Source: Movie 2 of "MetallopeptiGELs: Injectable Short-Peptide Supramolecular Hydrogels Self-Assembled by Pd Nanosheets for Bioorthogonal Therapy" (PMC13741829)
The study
The authors make gels ("metallopeptiGELs") from the short peptide Fmoc-FF and ultrathin palladium nanosheets, and test them as catalysts meant to convert an inactive prodrug, diPro-5FU, into the chemotherapy drug 5FU, in cell culture and in mouse tumours.

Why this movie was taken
The caption says only "Timelapse of all timepoints". It most likely belongs to the apoptosis assay in cultured BxPC-3 human pancreatic cancer cells, imaged in an Incucyte microscope-in-incubator for 4 days. Four labelled panels: metallopeptiGELs alone (top left), diPro-5FU alone (top right), 5-FU (bottom left), metallopeptiGELs + diPro-5FU (bottom right). Grey is the transmitted-light image; green is most likely the CellEvent Caspase-3/7 off-on probe, which lights up when these apoptosis enzymes are active. Large "day" text is overlaid on some frames (the first reads "day 1"). The frame interval is not stated. Scale bar appears to read 400 µm.

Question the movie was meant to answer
How do cell coverage, cell appearance and the green caspase signal change over time under each of the four treatments, and how do the treatments compare?

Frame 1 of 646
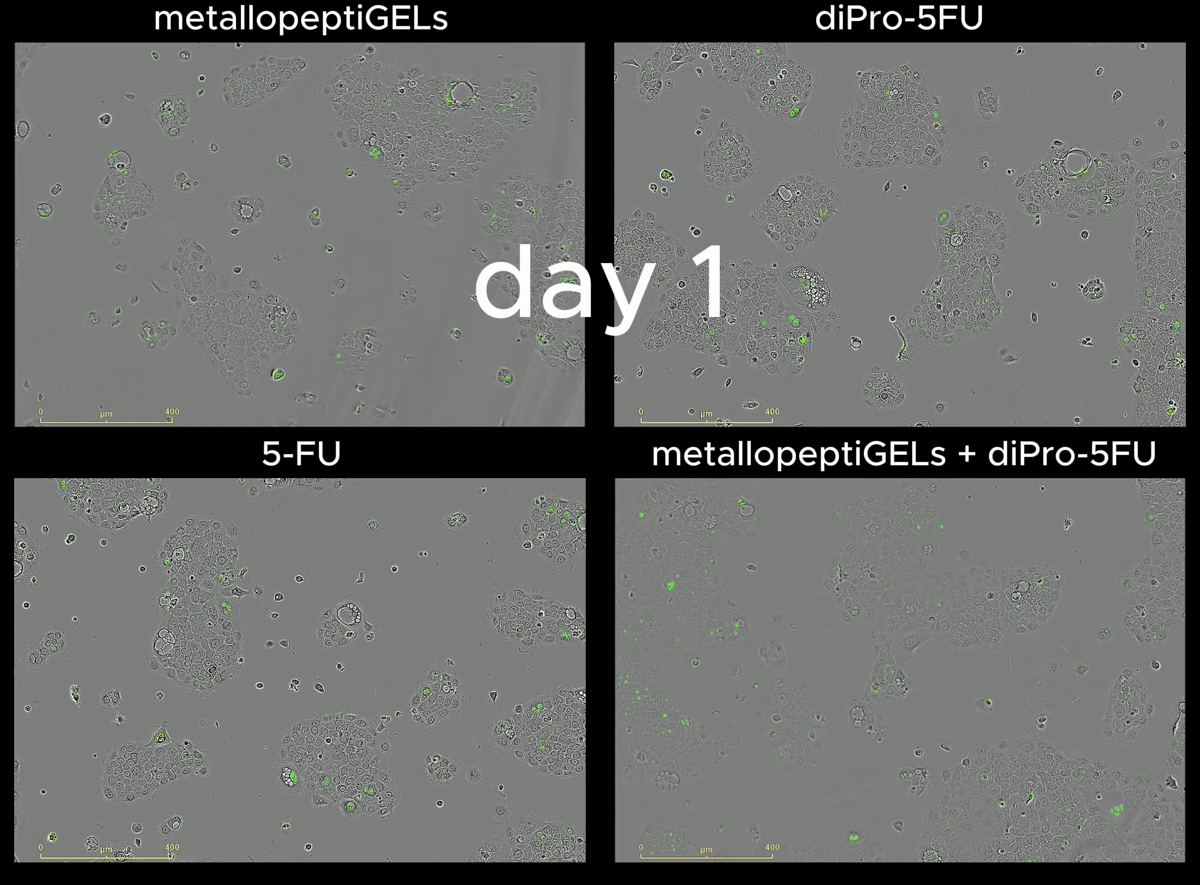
BxPC-3 pancreatic cancer cells normally adhere, divide and hold together through epithelial junctions, so their colonies grow as cobblestone sheets that spread and merge. The experiment asks whether palladium can switch on a drug beside them. In diPro-5FU, masking groups (probably propargyls) keep the drug from being converted into active nucleotides; palladium in the gel should remove them and release 5FU. In other work, 5FU's metabolites block thymidylate synthase and corrupt RNA and DNA, so dividing cells stall and die over days rather than hours. Executioner caspases-3/7 would then cleave the CellEvent probe, freeing a dye that fluoresces on DNA. Gel alone and prodrug alone test whether either part is harmful by itself; 5FU is the positive control.

On day 1 all four cultures are subconfluent: flat, tightly packed islands lie between bare substrate and scattered single cells, some rounded. Several islands hold large clear cavities, possibly vacuoles or fluid trapped between cells. Caspase-active cells are sparse in every panel, within islands and among loose cells, which suggests background death rather than a treatment effect. Cells in the combination well look faint, probably because gel or focus weakens contrast, so their coverage is harder to judge.

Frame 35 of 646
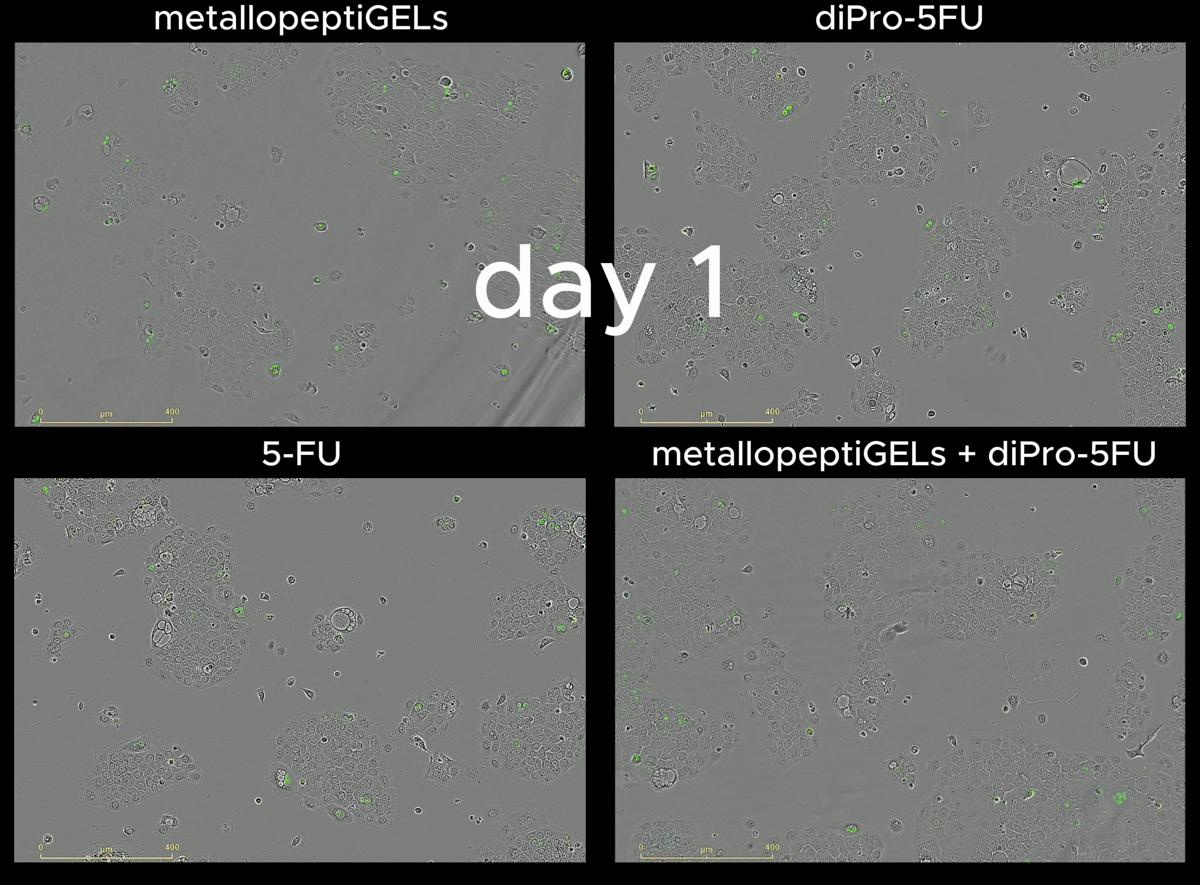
Over this step, which is probably only hours, the cells mostly reorganise within their colonies, and no drug response has yet emerged. In the prodrug well the islands remain cohesive while their outlines bulge and shift and loose cells change position, as expected when epithelial cells spread and jostle while still attached. 5FU-treated islands look equally intact, which fits a drug that probably needs one or more attempted division cycles to kill.

Several cavities change quickly: the large one in the gel-only island shrinks to a small remnant, while one in a small 5FU island persists and looks slightly larger. This favours fluid that cells pump and leak, though detaching cells could also collapse a cavity. Caspase-positive cells stay sparse everywhere; some bright ones vanish, probably as corpses detach, and few appear.

Islands in the combination well are now resolved, so their earlier faintness was largely optical. Folds that sharpen beside the gel-only cells may be a thin, shifting edge of gel, but palladium-loaded gel in bulk is opaque black, so their identity is uncertain.

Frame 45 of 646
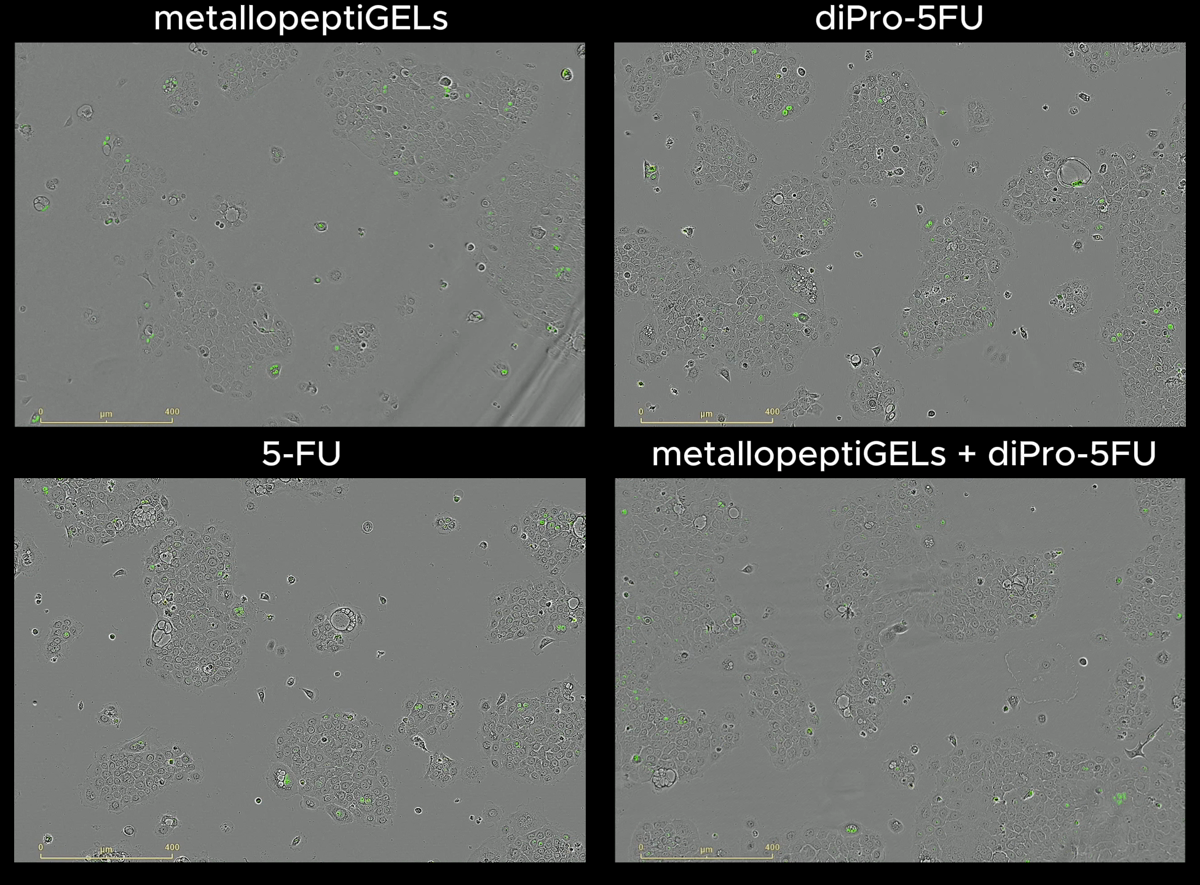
The cells have not visibly changed: individual cells, colony outlines, cavities and caspase-positive spots match in all four wells. The movie is probably holding one time point here, so this stillness says nothing about how fast the cells move or die, and frame number is not a steady clock for the biology.

Two colonies that the day label had covered can now be read. Beside the folds in the gel-only well, a broad island remains a cohesive epithelial sheet right up to the presumed gel. It contains a few caspase-active cells, including a tight cluster of small bright spots that could be one cell breaking into apoptotic bodies or several neighbours dying together. Intact cells surround them, so contact with the gel is not causing obvious widespread killing at this stage. The uncovered prodrug island is likewise continuous, with only scattered caspase activity. Both fit background death on day 1.

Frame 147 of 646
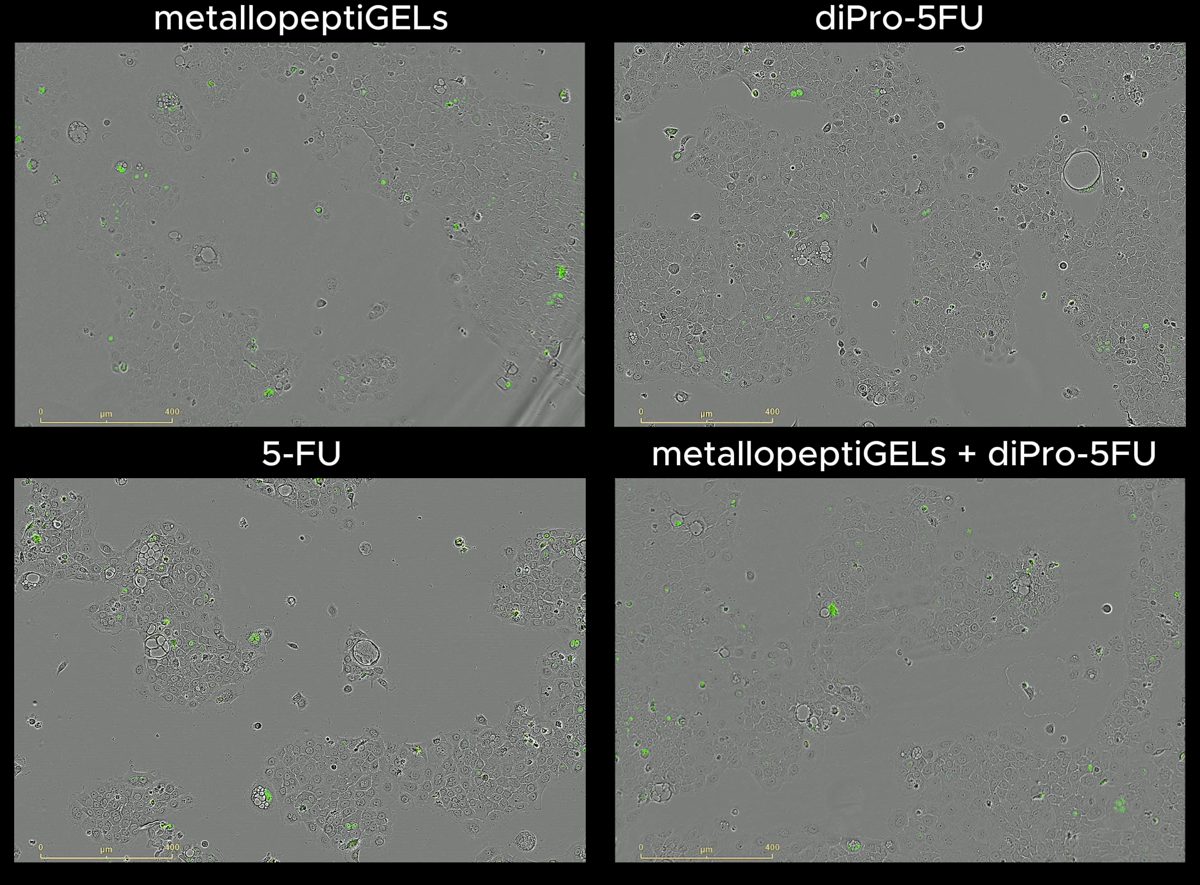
The epithelial islands are now spreading and fusing, and the first difference between wells is in how the sheets close rather than in death. In the prodrug well, neighbouring islands have joined into broad cobblestone sheets of flattened cells, so diPro-5FU alone is not visibly stopping expansion. Gel-only islands have also merged and still reach the presumed gel, although a wide bare area remains between their two main sheets and a small caspase-active cluster beside the folds has brightened.

5FU-treated cells still move and adhere: the lower islands fuse early in this interval. Yet wide bare areas remain, and the upper-left colony looks lumpier, with more rounded cells. This may be early drug stress, since 5FU blocks DNA synthesis before it kills, but these islands began farther apart. The cavity in the small 5FU island loses its row of side vesicles and widens from about 65 to 80 µm, as if they fused with it while its cells kept pumping fluid in.

Caspase-positive cells remain scattered everywhere. The combination well keeps broad, faint sheets with a few brighter clusters, so effective 5FU release is not yet evident.

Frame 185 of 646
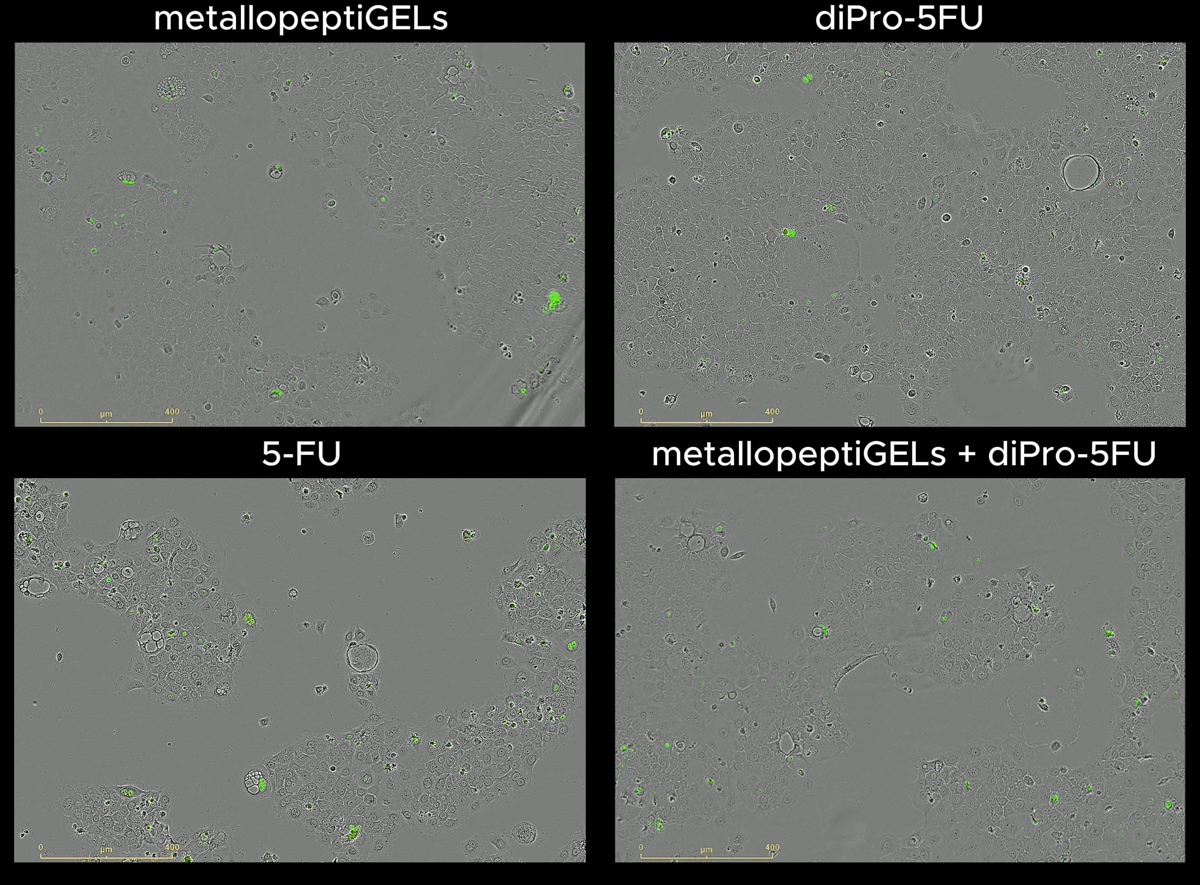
The prodrug-treated epithelium is now close to confluent, the strongest sign so far that masked diPro-5FU leaves these cells able to spread and probably to divide. Its islands have joined across most remaining gaps, with only scattered caspase-active cells and one new bright cluster. A vacuolated-looking cluster in this well empties and leaves a smooth, flat patch roughly 200 µm across inside the sheet, perhaps one or a few very spread cells, or cells lifted over fluid.

5FU-treated islands stay joined along the lower and right-hand sheets, but wide bare areas remain and many cells look granular or rounded. Migration and adhesion can continue while DNA synthesis is blocked, so fusion does not argue against drug action.

In the gel-only well, a broad bare gap still separates the left and right sheets, although its cells look healthy. The caspase-active cluster near the presumed gel brightens abruptly after another held image, while the sheet around it stays intact, so this is probably local death or collected corpses. In the combination well, the earlier bright cluster fades and a caspase-negative cell, probably stretched under tension, borders an open gap. Widespread apoptosis is still absent.

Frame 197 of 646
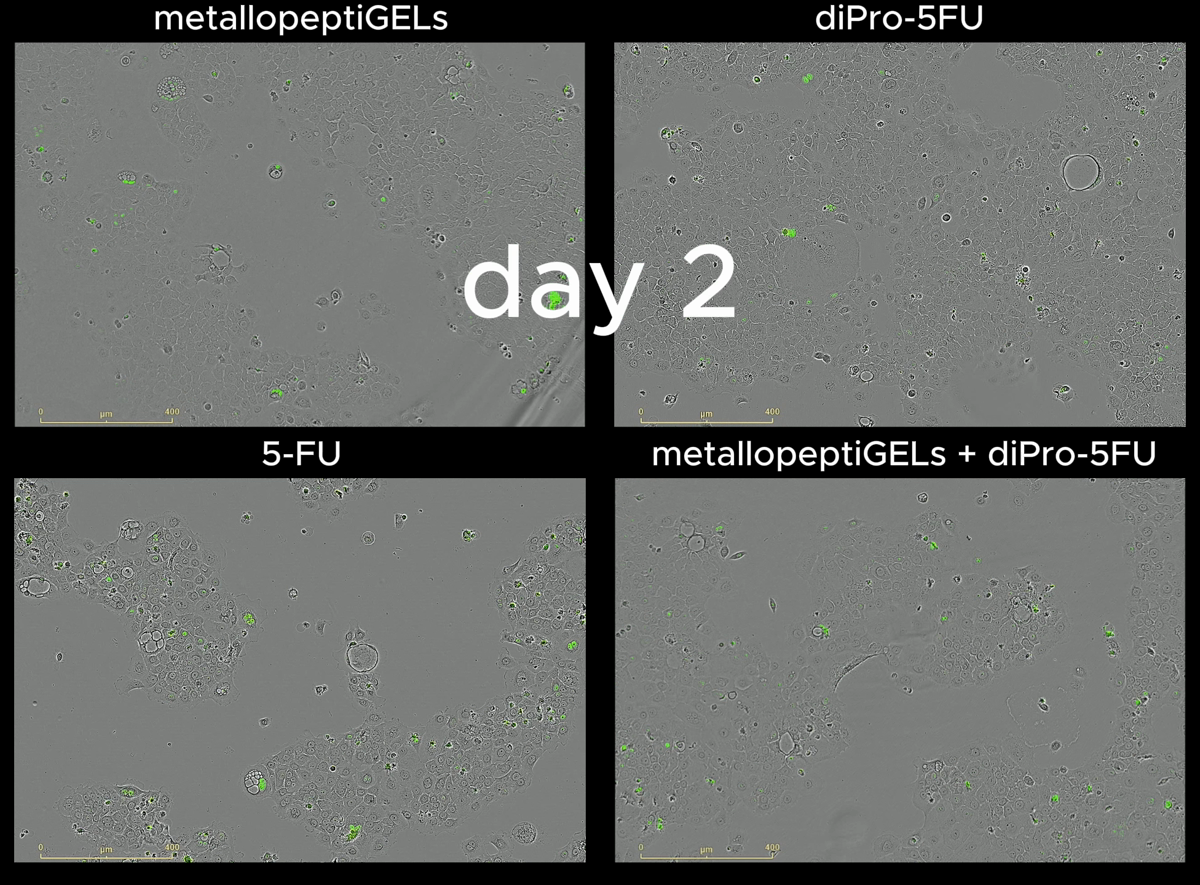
The cells have not visibly changed: sheets, caspase-positive clusters and the bare gaps match in all four wells while a "day 2" label appears. The movie is holding one time point again, so the stillness is not a pause in the biology.

The label does give the earlier changes a clock. Six recorded steps separate the scattered islands from these merged sheets, so if the labels mark whole days each step is about four hours. BxPC-3 cells typically double in about two days or more, so many cells would have had time for at most one division. Much of the closure in the prodrug well is therefore probably flattening and spreading, and its near-confluence is weaker evidence of continued division than I suggested.

The same clock makes the sparse caspase signal in the 5FU well unsurprising. Cells can take up 5FU and stall in S phase well before executioner caspases switch on, so low apoptosis at day 2 cannot yet show whether the palladium gel is releasing active drug. Open space is not informative either: the gel-only well also keeps a wide central gap, so the gaps beside 5FU and combination cells are not yet a drug effect.

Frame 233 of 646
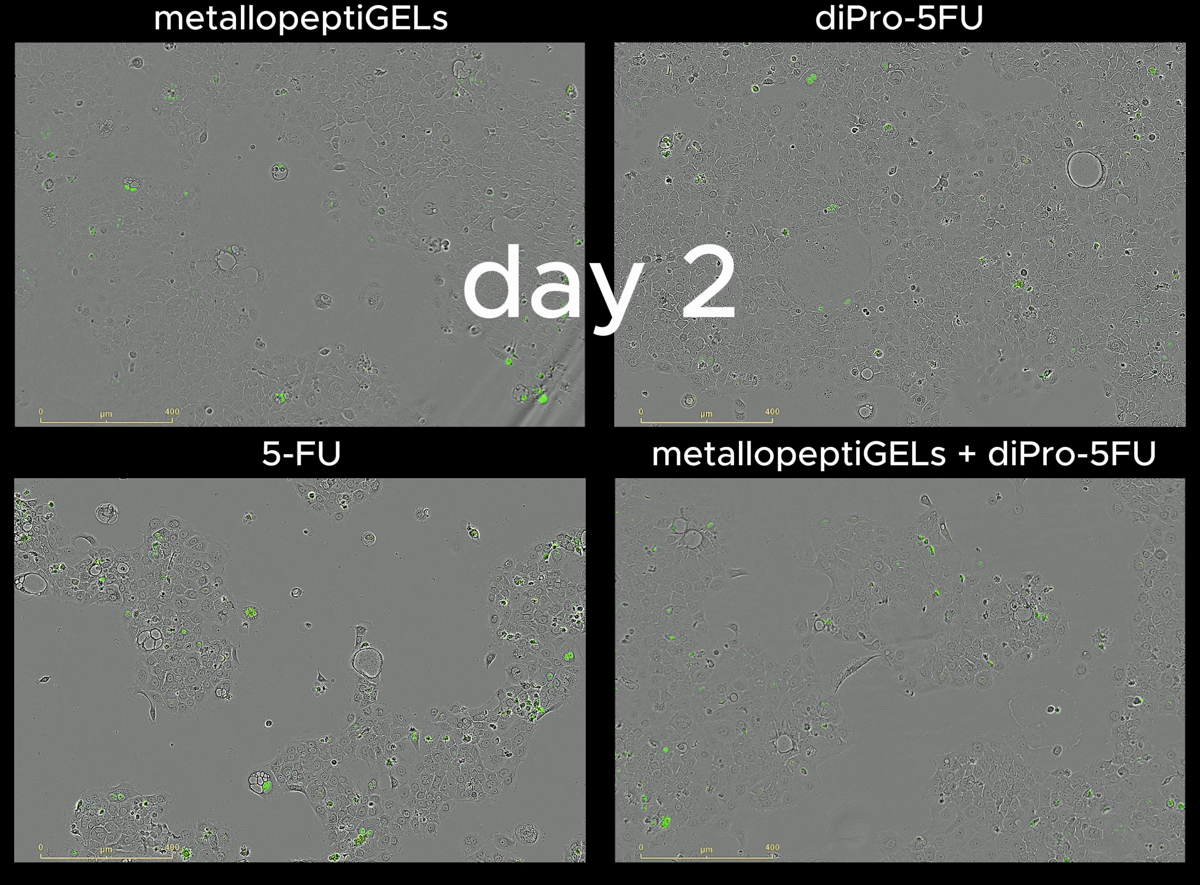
The 5FU-treated epithelium now gives its first hint of a caspase response, though a modest one. After another held image, the right-hand sheet looks more ragged and granular along its free edge, with rounded, refractile cells and more caspase-active spots there and around the lower-left island. Cells that entered S phase with thymidylate synthase blocked are probably beginning to die, but ordinary edge shedding could look similar over one step.

In the gel-only well, the bright cluster has gone from its earlier position in that same step, while new bright spots lie beside the gel folds. This favours loose or shifting corpses over a spreading zone of killing. The prodrug sheet also loses its central bright cluster and stays continuous.

In the combination well, cells bordering the gap form a smooth, concave edge, probably under tension across their junctions. Local caspase-active groups brighten near the lower-left margin, but broad sheets persist, so a 5FU-like response remains unproven.

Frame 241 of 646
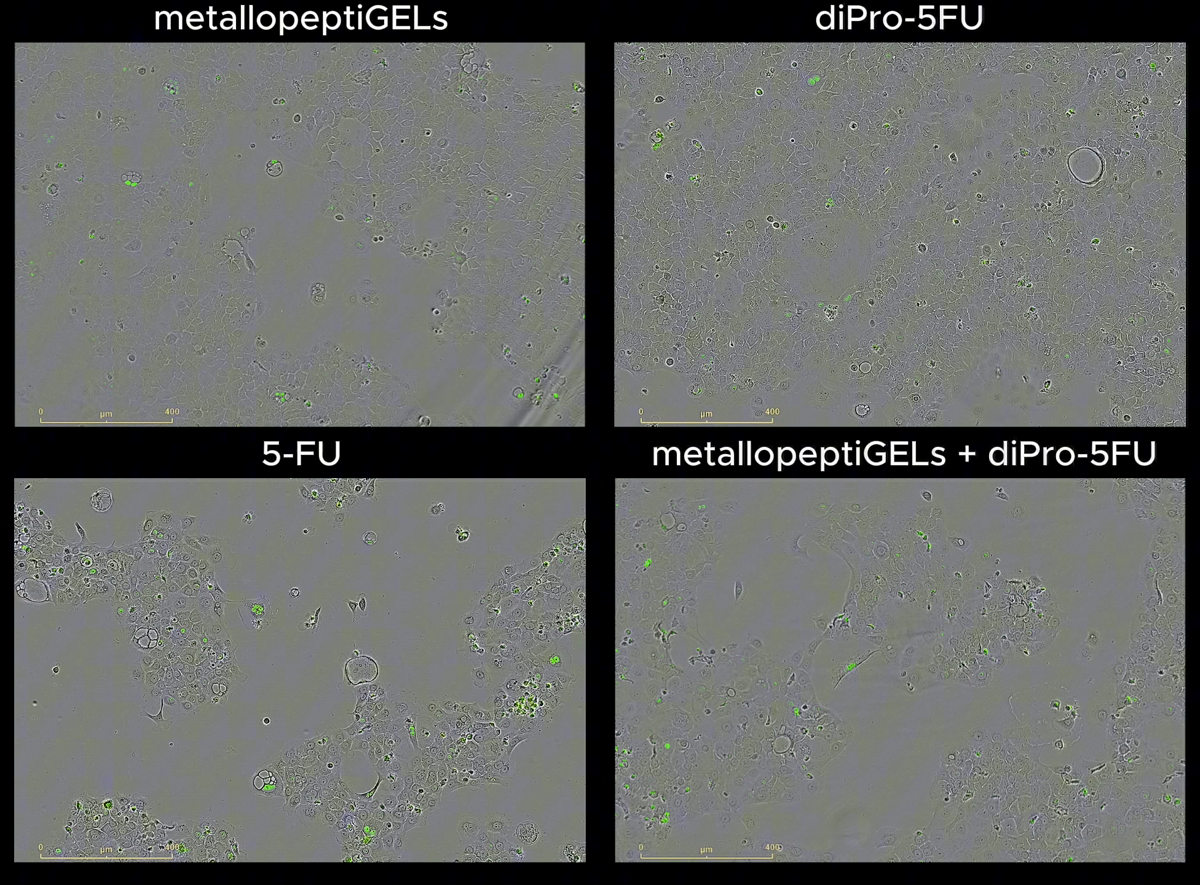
The 5FU sheet now tears for the first time inside its own tissue. A round gap roughly 100 µm wide opens in one step within the lower sheet, which had been continuous, with a caspase-active cell stretched along its rim. Loss of a few dying cells under junctional tension would produce this. The right-hand sheet's ragged margin meanwhile draws into a straighter, oblique edge, probably because cells re-spread after shedding, so raggedness alone was weak evidence of death. The small cavity-bearing island stays attached to the sheet below.

In the combination well, the stretched cell at the gap's edge turns caspase-positive while still fully spread, so executioner caspases can switch on before a cell lets go. The larger of two neighbouring cavities has shrunk sharply and the spoke-like folds around it have relaxed, suggesting that fluid pressure or tension had been pulling on its neighbours. A spindle-shaped cell lies alone in the gap, and caspase spots increase only slightly overall.

Gel-only cells still form a sheet beside the folds while the bright spots there dim, again fitting corpses clearing. The prodrug sheet stays intact, so no broad palladium-dependent killing is evident yet.

